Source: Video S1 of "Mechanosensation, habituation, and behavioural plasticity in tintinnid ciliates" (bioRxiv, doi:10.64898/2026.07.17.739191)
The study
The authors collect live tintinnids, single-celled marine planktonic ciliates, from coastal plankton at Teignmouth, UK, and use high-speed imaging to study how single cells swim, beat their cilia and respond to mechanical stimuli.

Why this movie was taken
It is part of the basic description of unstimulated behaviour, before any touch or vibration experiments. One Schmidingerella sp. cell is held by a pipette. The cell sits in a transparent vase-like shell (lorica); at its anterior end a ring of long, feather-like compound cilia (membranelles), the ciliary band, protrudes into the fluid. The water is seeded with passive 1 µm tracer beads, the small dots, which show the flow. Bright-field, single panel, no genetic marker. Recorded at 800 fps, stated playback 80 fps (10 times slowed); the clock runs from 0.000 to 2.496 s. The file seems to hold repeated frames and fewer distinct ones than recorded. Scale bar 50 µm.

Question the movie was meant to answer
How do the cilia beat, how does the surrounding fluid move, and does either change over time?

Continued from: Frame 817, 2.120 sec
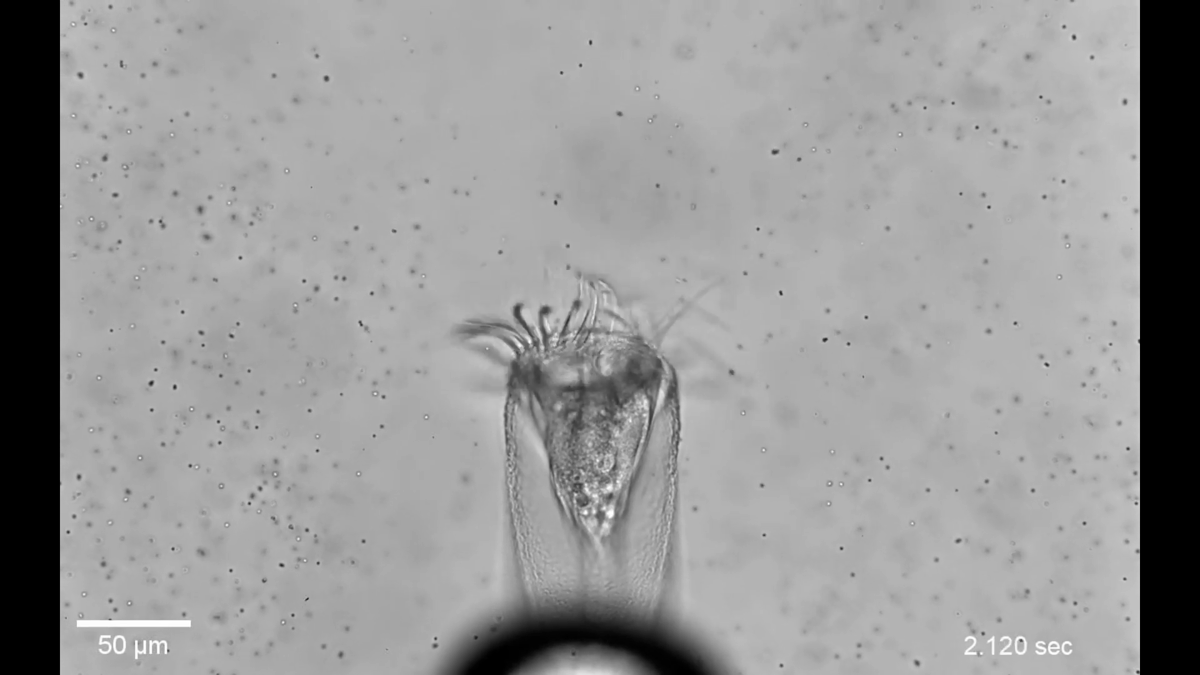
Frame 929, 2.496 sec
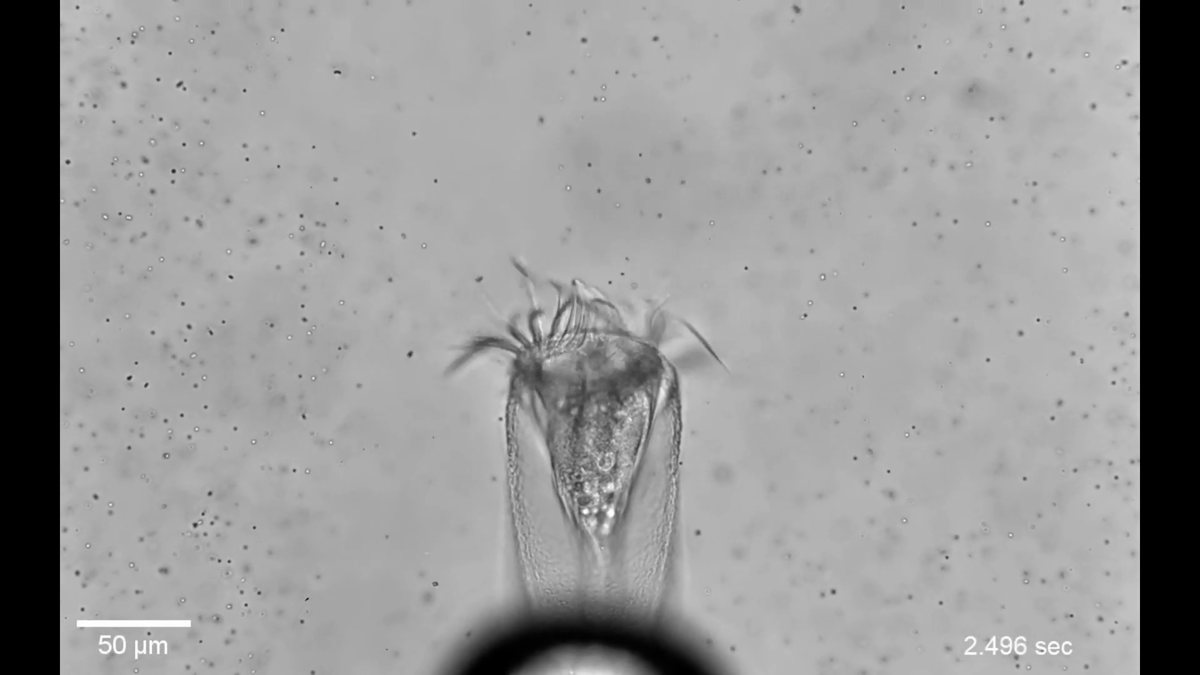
The cell has regained nearly full forward pumping by the end of the recording, about 1 s after the anterior jet stalled near 1.5 s. Water ahead of the band approaches at about 0.6 mm/s, within the range of the first bout, while the cluster beside the lorica moves little. Another bead, beside the outer tips, seems to be swept outward and backward as a long blade swings from forward-slanting to arched. This fits membranelles imparting pulses close by that blend into a steadier current farther off.

The band repeats in about 27–28 ms, near 36–37 beats per second, the resting rate. Over many beats, hooked postures appear first near one flank and then pass across the rim to the other in about one cycle, while a dark lobe of passing membranelles crosses back. This fits a metachronal wave circulating around the ring.

Outer blades arch over the lorica edge again, so their shallower reach at 1.709 s was probably an unfinished recovery of the stroke. The body is back near its original position and its contents largely resemble the start. This unstimulated cell thus reversed, quickened and recovered reversibly, consistent with a transient ciliary signal, perhaps calcium, which this movie does not measure.

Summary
The tethered Schmidingerella cell pumps water with its membranelles, plates of cilia bent by dynein-driven microtubule sliding. At first it beat steadily at 36–37 per second and drew water toward the oral end at about 0.55–0.65 mm/s, measured 70–120 µm ahead. At about 0.65 s, within a beat or two, it reversed: water left anteriorly at 1.2–1.4 mm/s and was drawn in from beside the lorica. The beat rate jumped to about 48 per second, then fell to 42–43 at 0.880 s and 38–39 at 1.272 s. The anterior jet faded to zero near 1.5–1.55 s, slightly after the authors' label ends (1.41 s), giving a single bout of nearly 0.9 s. Backward pumping then rebuilt slowly, from about 0.3 mm/s at 1.709 s to 0.6 mm/s by the end, at 36–39 beats per second. The cell never withdrew, but its body slid about 3 µm inward at onset, held there, and returned as forward pumping recovered. In Paramecium, calcium entry into cilia causes reversal [PMC4588038]. A similar trigger is plausible here but was not measured.

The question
The movie answers this well for one cell. Stroke direction, waveform, rate and flow all change over time. In forward beating, outer blades arch back over the lorica edge. In reversal, blades curl over the rim, and outer ones extend straight beside the lorica before others swing forward. Near 1.7 s they follow an intermediate pattern without the full backward arch, which returns by the end. In both fully forward bouts, hooked postures cross the rim from one flank to the other in about one cycle while a lobe of membranelles crosses back, consistent with a metachronal wave circulating around the ring. Its handedness, its course during reversal, single-blade paths and three-dimensional flow remain unresolved, and one cell cannot show how typical this is.

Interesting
1. Reversal starts abruptly but forward pumping returns slowly. Flow turns within about 50 ms at onset, yet needs most of a second to rebuild after it stalls near 1.5 s. The band keeps beating at 36–37 per second through the stall, and at this scale water should follow the cilia within tens of milliseconds. The stroke shape itself therefore probably recovers gradually, perhaps as calcium clears. Fairly sure of the time course, less of the cause. Ciliary calcium imaging with flow mapping would test it.

2. The cell body responds at reversal onset. It moves about 3 µm inward within the first beats, its contents and stalk change appearance, and the lorica stays still and sharp. Reversed thrust might push the body back or twist it. But the shift stays constant while the jet falls by roughly half, so partial stalk contraction is also plausible; in Schmidingerella a contractile myoneme lies in the posterior cell and stalk [PMC7384128]. Confidence is high for the shift and low for its cause. Tracking stalk length in two focal planes would decide.

3. Beat rate and stroke direction change together at onset but separate later. By about 1.35 s the rate is nearly at rest, yet water is still driven anteriorly. One falling signal acting on two processes with different thresholds could explain this, as could separate controls. Moderately sure of the order. Full-rate tracking of single membranelles, with external calcium varied, would test it.

